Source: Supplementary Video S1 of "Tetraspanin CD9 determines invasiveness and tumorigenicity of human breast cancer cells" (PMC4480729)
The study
The authors co-culture human breast cancer cell lines with bone marrow-derived multipotent mesenchymal stromal cells (MSCs) from healthy adult donors, film them live, and test what CD9, a membrane protein, does in adhesion, migration and invasiveness.

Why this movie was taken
It shows the parental cancer line, with no knockdown or blocking antibody. MDA-MB-231 cells express DsRed (red) and MSCs express GFP (green). They were plated 1:1 at 1,300 cells/cm2 and incubated overnight before filming. Imaging is by total internal reflection fluorescence (TIRF; 488 and 561 nm lasers), which excites only about 100 nm above the coverslip, so only the parts of cells next to the glass are seen; where both signals overlap, the colour is orange to yellow. Single panel, 25 frames over 12 h (about 30 min apart if evenly spaced). Scale bar 25 µm.

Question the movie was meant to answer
How do the cancer cells and the MSCs behave towards each other over time when cultured together?

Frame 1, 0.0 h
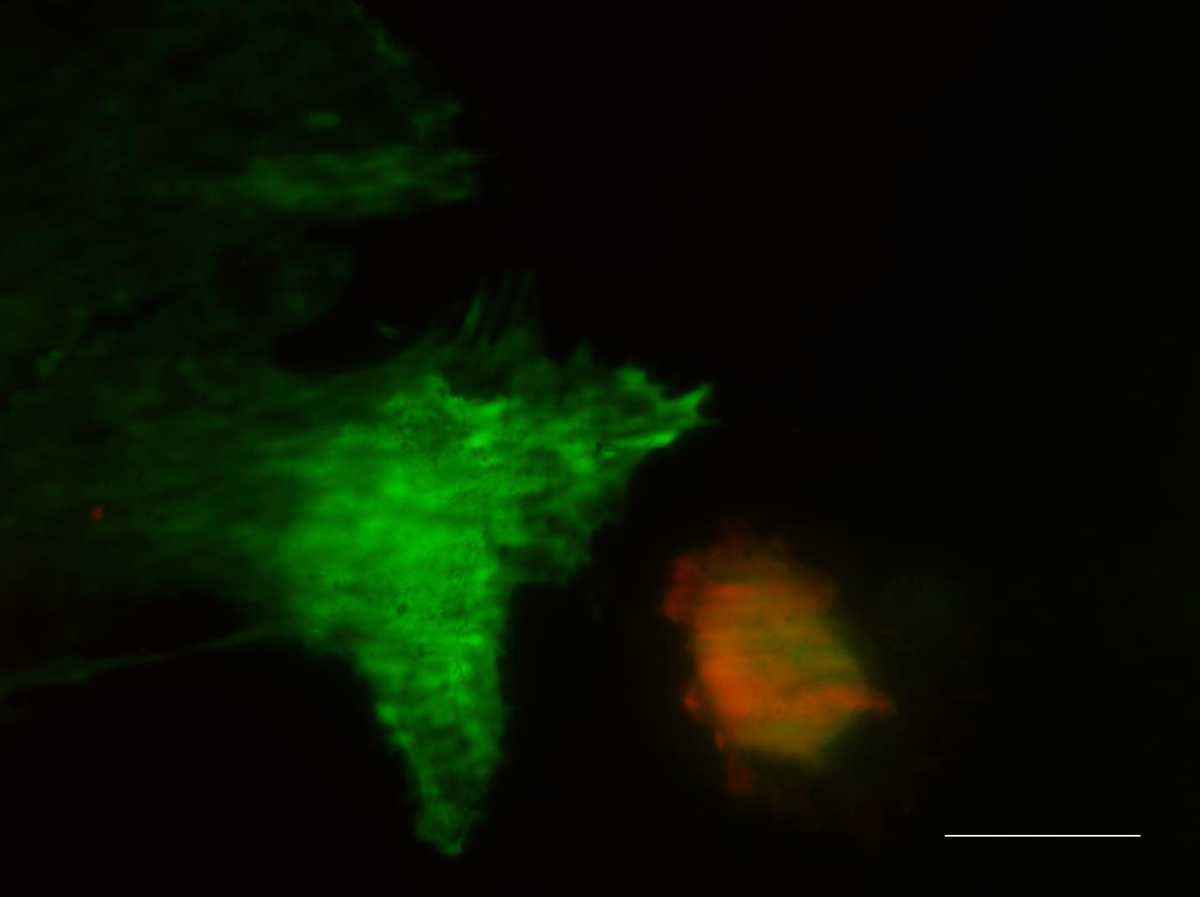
This co-culture pairs two motile, adherent cell types: MDA-MB-231 breast cancer cells carrying DsRed and GFP-labelled marrow MSCs, the kind of stromal cell that tumours can recruit. Both crawl by extending actin-driven protrusions, gripping the substrate through integrins and pulling the rear forward by actomyosin contraction. CD9, a tetraspanin that associates with integrins and other membrane proteins (PMC3629153), can influence these adhesions and cell-cell contacts. With CD9 left undisturbed, this movie provides the baseline for how the two cells approach, touch or avoid each other.

After the overnight incubation, both are attached. The MSC footprint has a bright, closely apposed region ending in two tapered arms, set against a much dimmer sheet; the sheet may be a part of the same cell farther from the glass or a second MSC. Fine spikes along the bright region's upper margin could be filopodia or retraction fibres. The cancer cell is much more compact, about 30 µm across, with small lobes at its edge that may be ruffles or blebs. A gap of roughly 10 µm separates them, with no contact visible at the glass. On its far side, faint DsRed flecks reach about 10-15 µm beyond the edge, probably remnants of a margin it has just withdrawn. Streaks run in one direction in both cell types whatever their shape; TIRF illumination itself can be streaked (PMC4550233), so they are no evidence of actin bundles. GFP-channel signal inside the cancer cell could reflect bleed-through, green emission from DsRed itself (known for some variants, PMC2678115), overlapping MSC membrane or transferred material; one frame cannot distinguish these.

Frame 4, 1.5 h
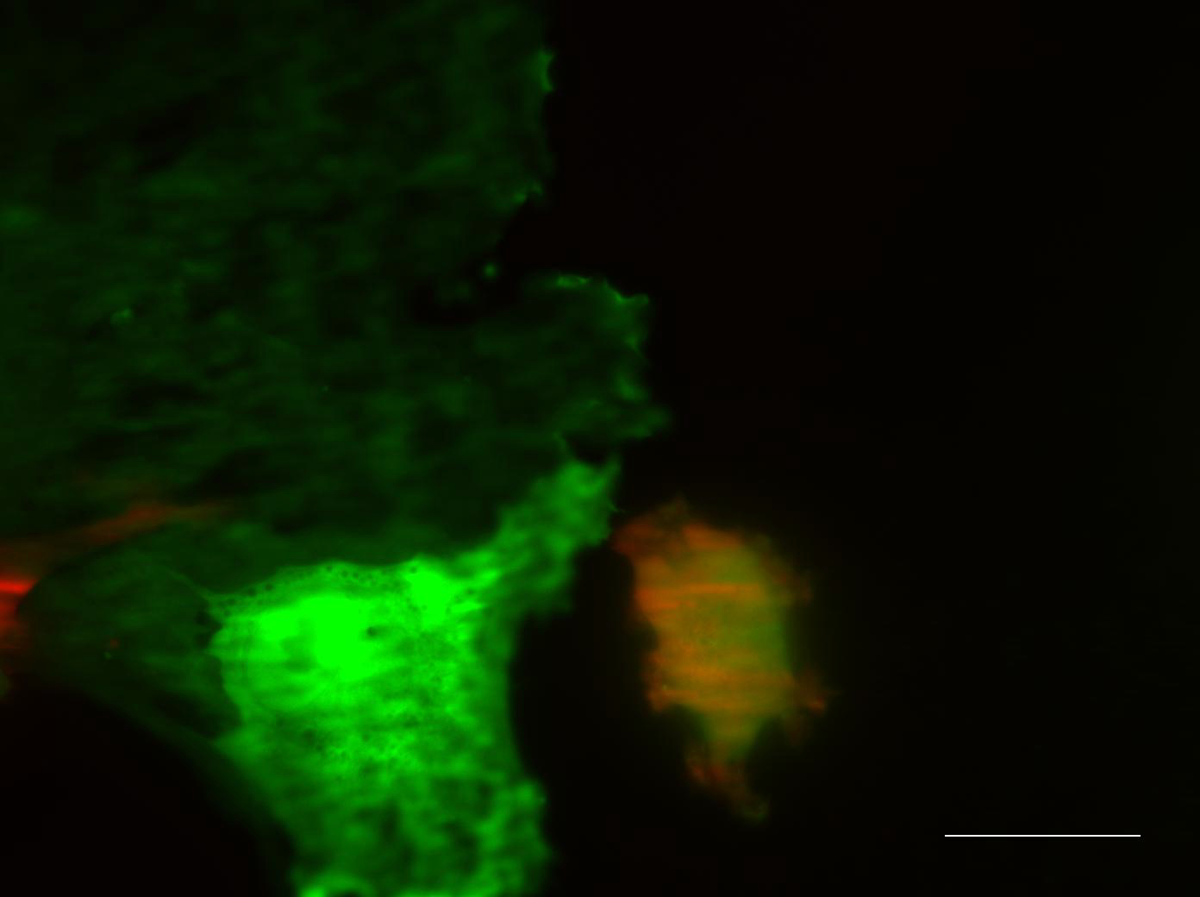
The MSCs are remodelling their adhesions faster than the cancer cell is travelling. By 0.5 h the brighter MSC has withdrawn its arm near the cancer cell and broadened its other arm into a wide lamella. From 1.0 h it sends out a new protrusion, which by 1.5 h ends within a few micrometres of the cancer cell. Actin polymerisation probably drives the extension and actomyosin contraction the withdrawal. A sharp margin now separates the brighter cell from the dim sheet, so these are probably at least two overlapping MSCs. The dim one is advancing its own thin lamella with bright edge spots.

The cancer cell has shifted about 7 µm toward the MSCs and lengthened slightly, so both sides close the gap; the DsRed flecks on its far side have largely gone, as expected if they were remnants of a withdrawn margin. Whether this is attraction or random exploration is unclear, and contact is not certain. A second cancer cell extends a process about 30 µm into the opposite side of the MSC area. Being visible in TIRF, it lies close to the glass, perhaps beneath the MSC.

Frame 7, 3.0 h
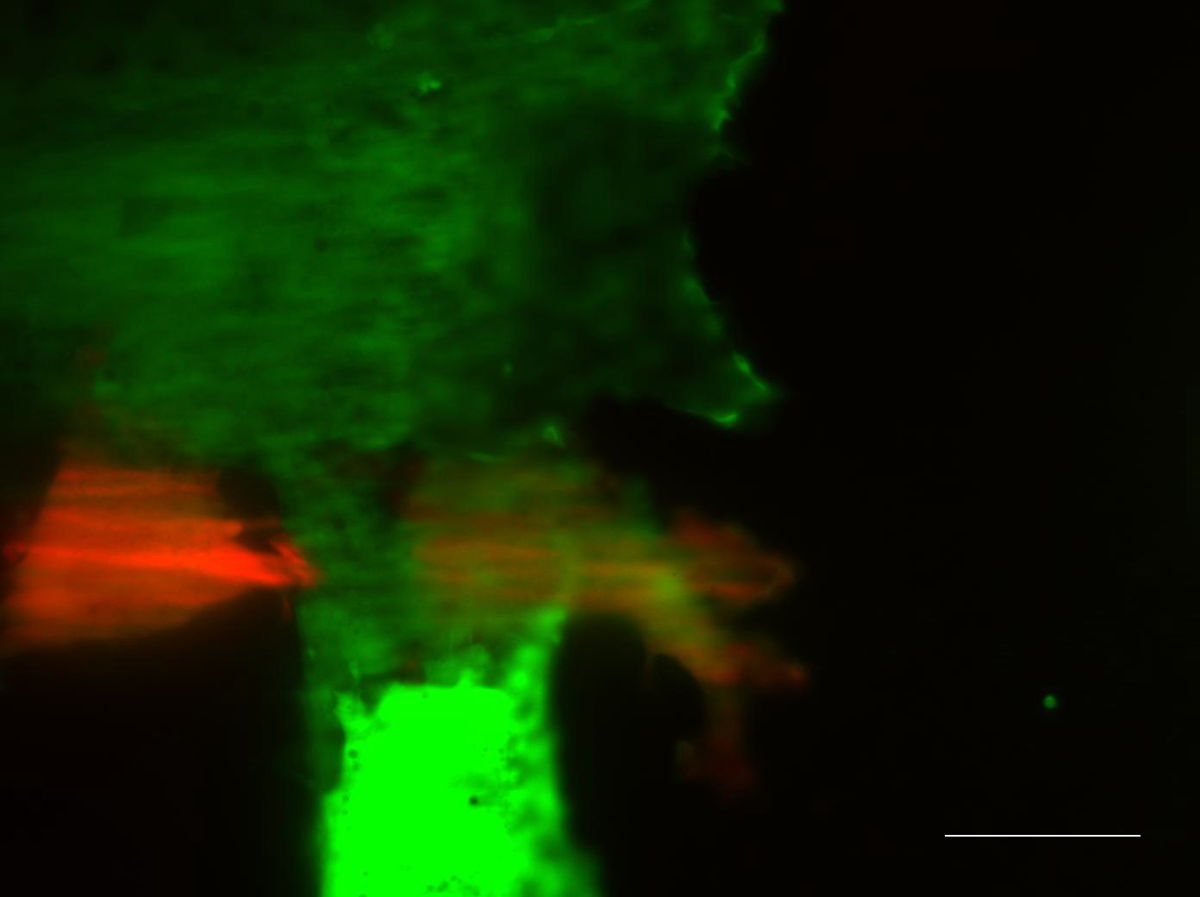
The cancer cell has turned from compact to migratory and pushed in among the MSCs. By 2.0 h it sends a lobe up against the brighter MSC. By 3.0 h its front has advanced about 25 µm, well inside the dim MSC's footprint, while its rear is drawn out into narrow tails, as expected when adhesions release slowly. Since TIRF still shows its DsRed footprint there, it may have wedged between MSC and glass, but GFP signal persists over the same area, so the order of the layers is open. Its GFP-channel signal predates contact, so the mixed signal alone does not prove overlap or transfer. A round GFP-bright body, about 3-4 µm across, appears on the cancer cell's free edge at 2.0 h, away from the visible contact, sits farther in at 2.5 h and is no longer distinct at 3.0 h. It is probably MSC-derived debris or a vesicle; whether it was taken up, lost or lifted from the glass is not shown.

The brighter MSC meanwhile withdraws its arm, and its upper margin recedes about 15 µm. Contact-triggered retraction is plausible, but this cell was already withdrawing arms before contact. The dim MSC advances its lamella into free space and gives up ground on the opposite flank. There the second cancer cell, between 2.5 and 3.0 h, spreads into a fan, its tip meeting the MSC margin. Neither cancer cell is repelled so far.

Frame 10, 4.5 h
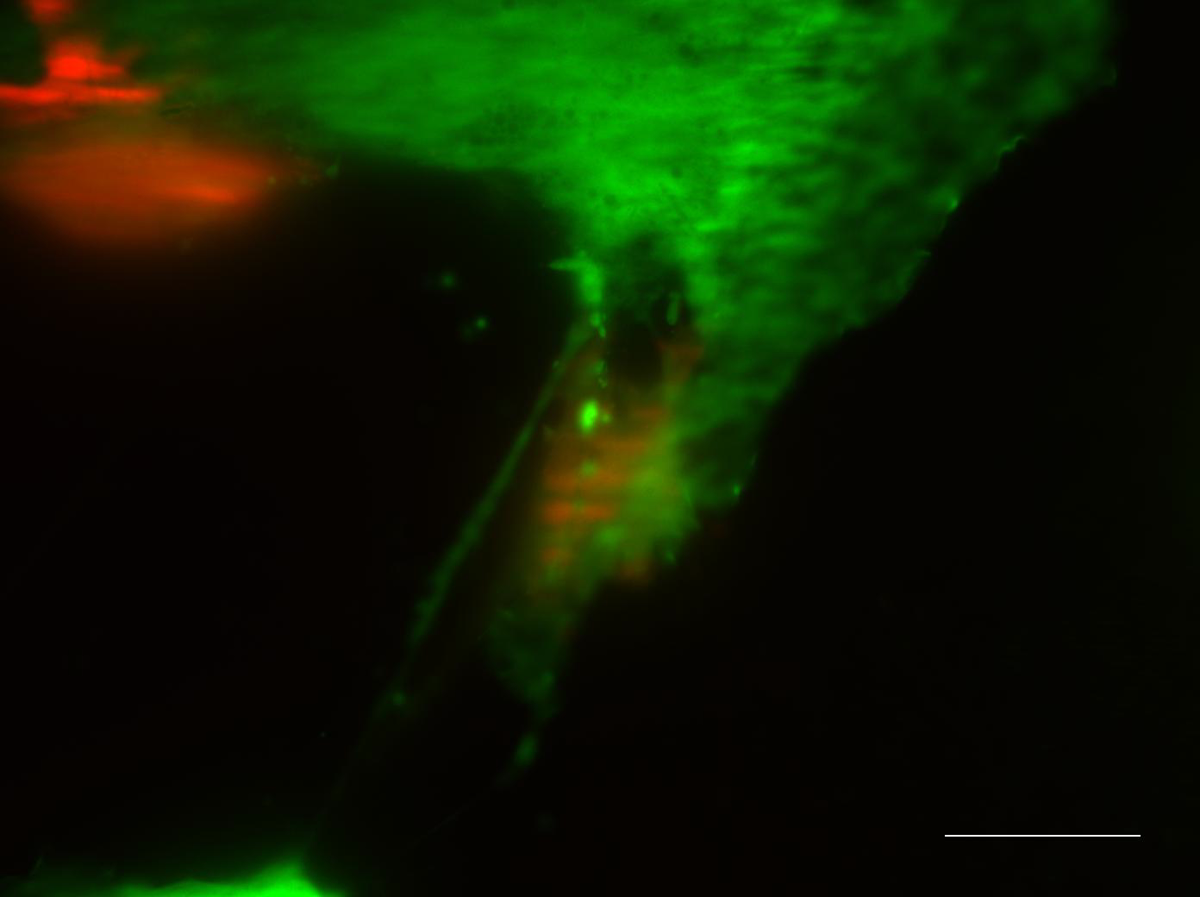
The two MSCs are pulling apart while the first cancer cell stays associated with the dimmer one. The brighter MSC's front recedes steadily behind concave edges and retraction strands until it is almost out of view. By 4.5 h one prominent strand, about 75 µm long, still runs between the MSCs, with fainter threads beside it. It is probably a retraction fibre held by residual adhesions, because TIRF places much of it near the glass. A nanotube is possible, but no cargo movement is resolved. The dimmer MSC advances its free edge over 40 µm, so its flank beside the first cancer cell is probably trailing.

The first cancer cell keeps its position until 4.0 h. By 4.5 h it loses its thin tails, halves its footprint and shifts about 12 µm toward the MSC body, with a row of GFP-bright beads now lying along it. The second overlaps the MSC at 3.5 h and stretches along its margin at 4.0 h until its tip reaches the first cancer cell, then withdraws that tip and shifts away along the edge. At 4.5 h its outline is blurred, so it is probably partly off the glass; a sharp DsRed patch beside it may be its still-attached tail or a third cancer cell. Contact looks temporary and mobile, without clear repulsion; the MSC margin may guide the cell, though chance is possible.

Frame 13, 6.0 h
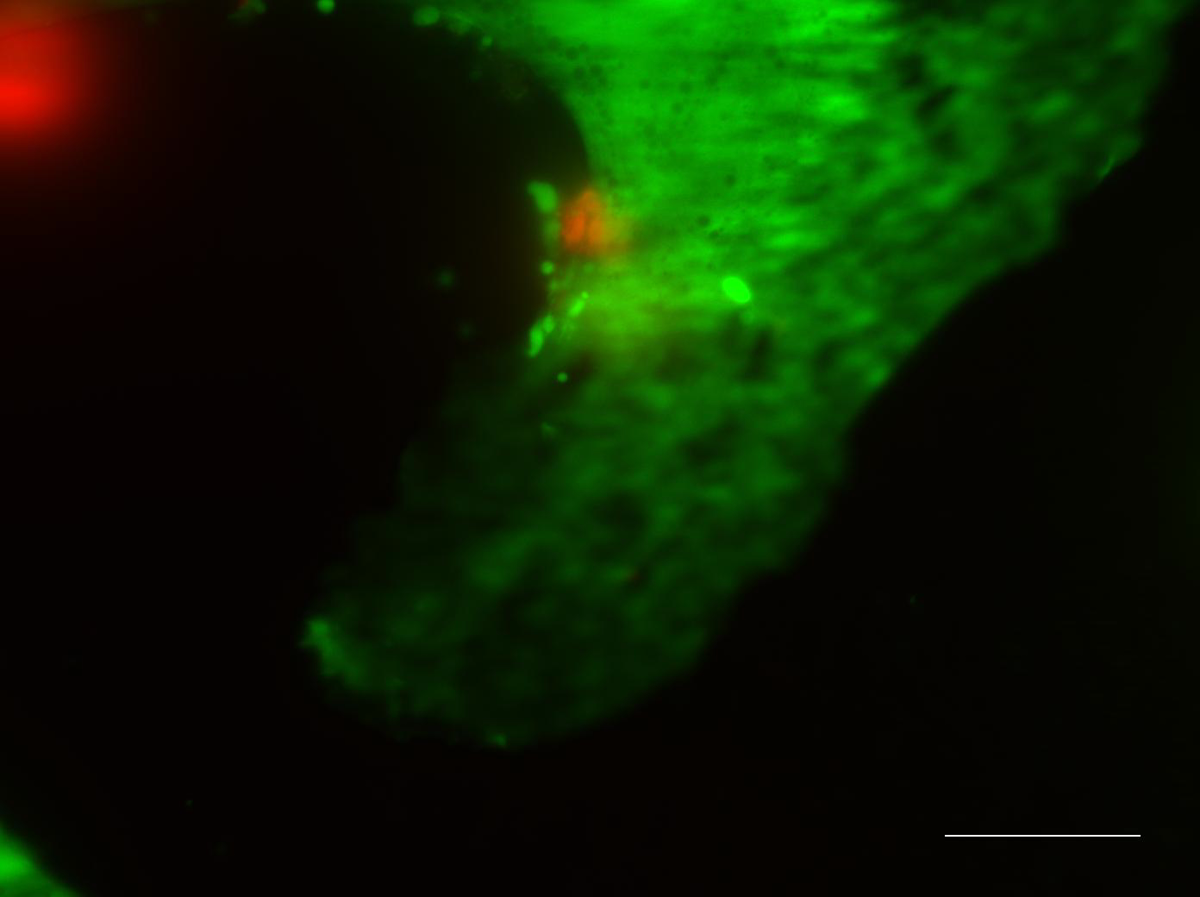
The dimmer MSC is now spreading around and past the first cancer cell rather than leaving it. Its trailing-looking flank reverses: by 5.0 h it has pushed an arm past that site, which hooks at 5.5 h and fills out by 6.0 h into a lamella about 60 µm wide, probably through renewed actin polymerisation and adhesion. The strand to the brighter MSC is gone by 5.0 h, so it detached or broke, as a retraction fibre would, although a nanotube could break too.

The first cancer cell shifts roughly 20 µm toward the MSC body by 5.0 h and comes off the glass: its footprint is already mostly blurred, and by 5.5 h only a diffuse DsRed glow is left. By 6.0 h the glow persists while a small, sharp DsRed patch appears roughly 10 µm away at the MSC's concave edge, so the cell probably remains raised and has set down a new foothold. With MSC membrane now on the glass beneath the glow, the cell has probably been lifted or climbed partly onto it. Rounding for division would also lift it and cannot be excluded. GFP-bright fragments beside it could be MSC retraction debris; transfer is unproven.

The second cancer cell also blurs into a bright, rounded glow at 5.5 h as it draws away from the MSC margin, and by 6.0 h it is partly out of view.

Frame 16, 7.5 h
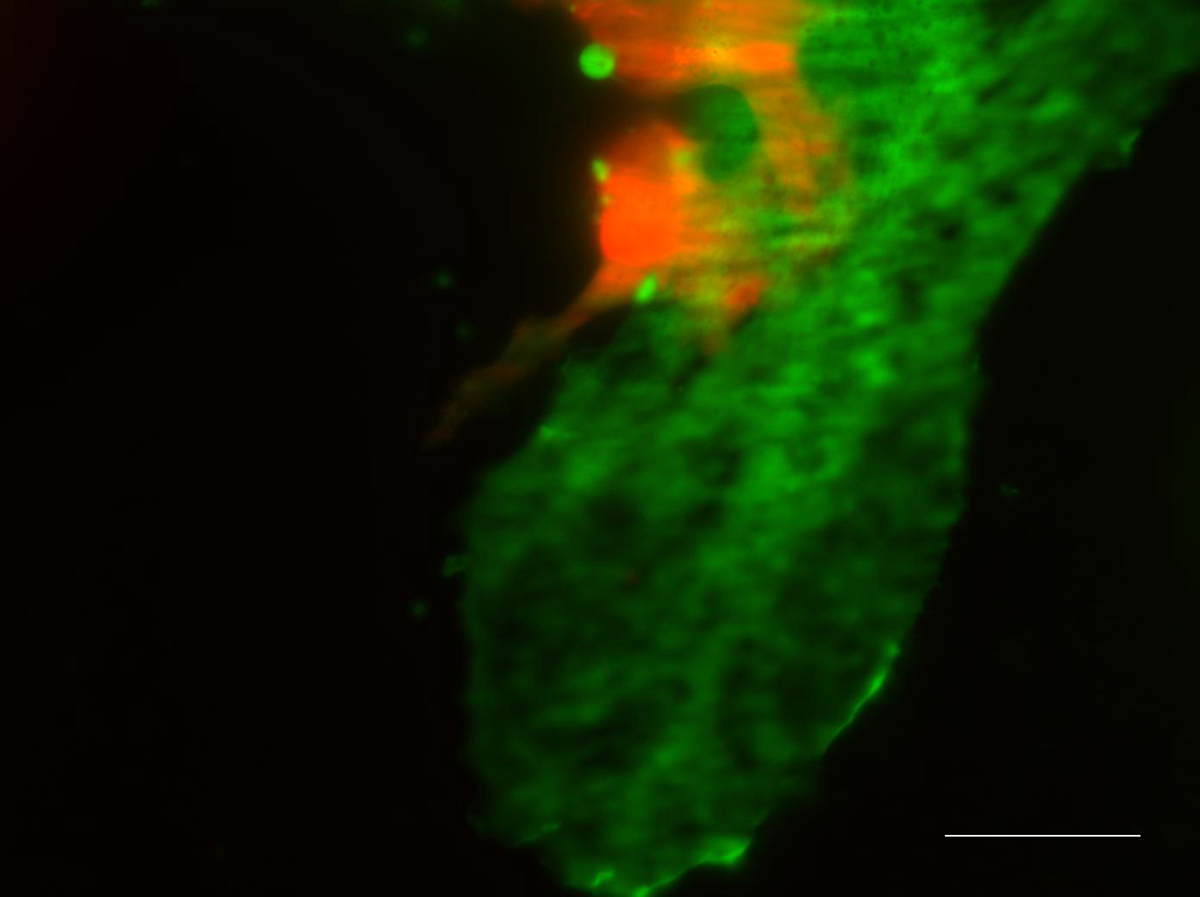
The first cancer cell re-spreads on the glass and invades the MSC's footprint, so its loss of footprint was temporary. Its small DsRed patch widens by 6.5 h, and by 7.0 h its footprint reaches deep into the MSC area and is larger than before the cell lifted. GFP signal weakens under parts of it, so the cell is probably wedging underneath and lifting MSC membrane from the glass, although MSC retraction would look similar. By 7.5 h the footprint has two lobes around a GFP-only oval. This may be a gap in the adhesion of one cell, but two cells side by side, perhaps daughters of a division during the rounded phase, would give the same picture; only one nucleus is clear. A thin process now extends about 30 µm along the MSC margin.

The MSC stays motile: its lamella forks by 7.0 h, then one lobe withdraws over 35 µm within half an hour while the other advances behind a bright, probably ruffling front. This resembles protrusions competing for a shared actin and adhesion supply.

GFP-bright bodies overlap the cancer cell at 7.0 h, but few remain at its edge by 7.5 h; uptake is unproven.

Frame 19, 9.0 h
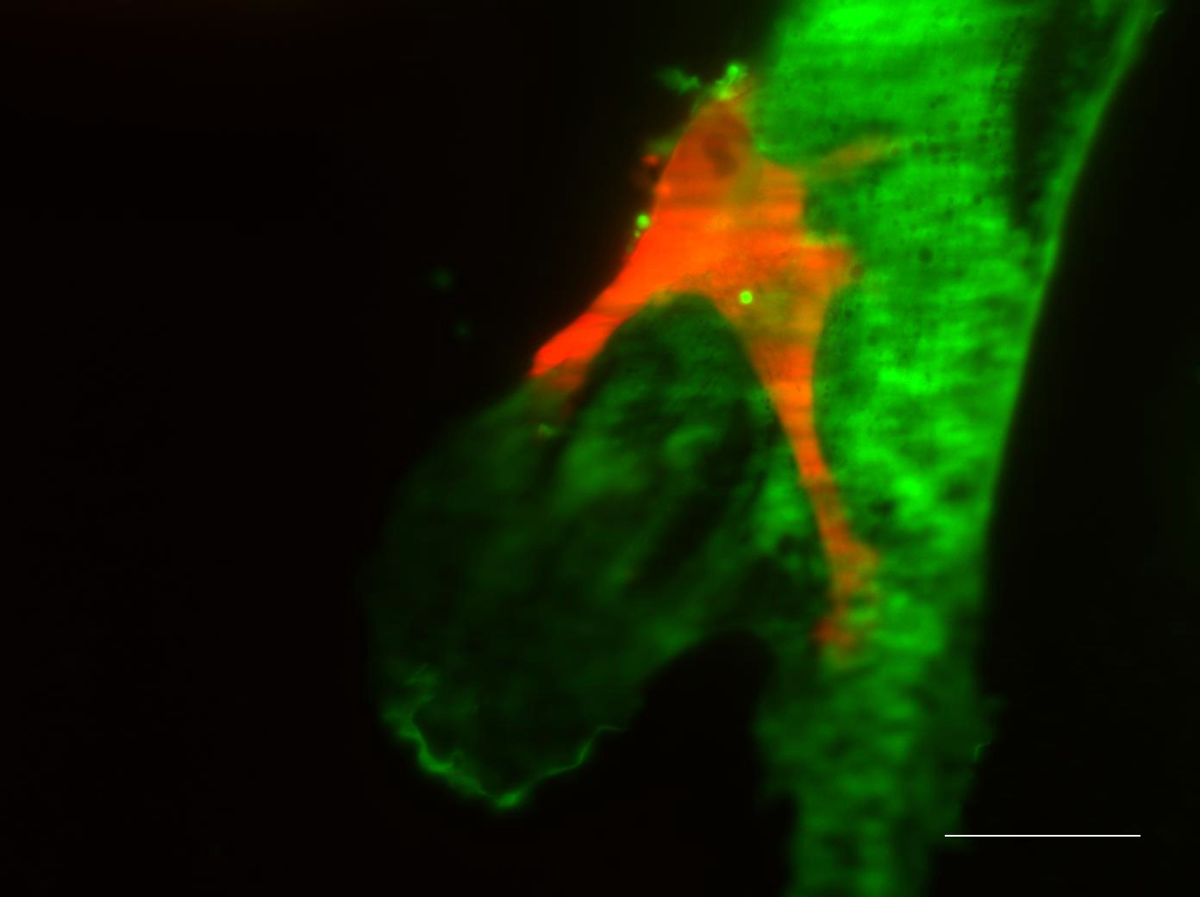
The cancer cell consolidates its hold on the glass and sends a process along the MSC's long axis. By 8.0 h the DsRed footprint on the far side is gone except for thin strands, the last of which disappears by 9.0 h, and the GFP-only oval narrows and vanishes. One cell retracting a lobe fits this; a sister or neighbour cell moving off would too. The remaining cell shows a single pale nucleus, about 10-12 µm wide, with a darker spot that is probably a nucleolus. The new process advances nearly 30 µm between 8.0 and 9.0 h, fastest in the second half hour, while the process I noted along the MSC margin pulls back about 15 µm without detaching. Sharp concave borders with little GFP inside suggest that the MSC is displaced or lifted off the glass there.

The MSC splits into a dim, ruffling lobe and a bright, elongated trunk with a taut outer edge, probably under actomyosin tension. A cleft appears at 8.0 h, largely fills, then reopens deeply by 9.0 h. The cancer process lies near this division, but whether it drives or exploits it is unclear. A GFP-bright round body moves from the cancer cell's edge to within its footprint, so uptake is possible but unproven.

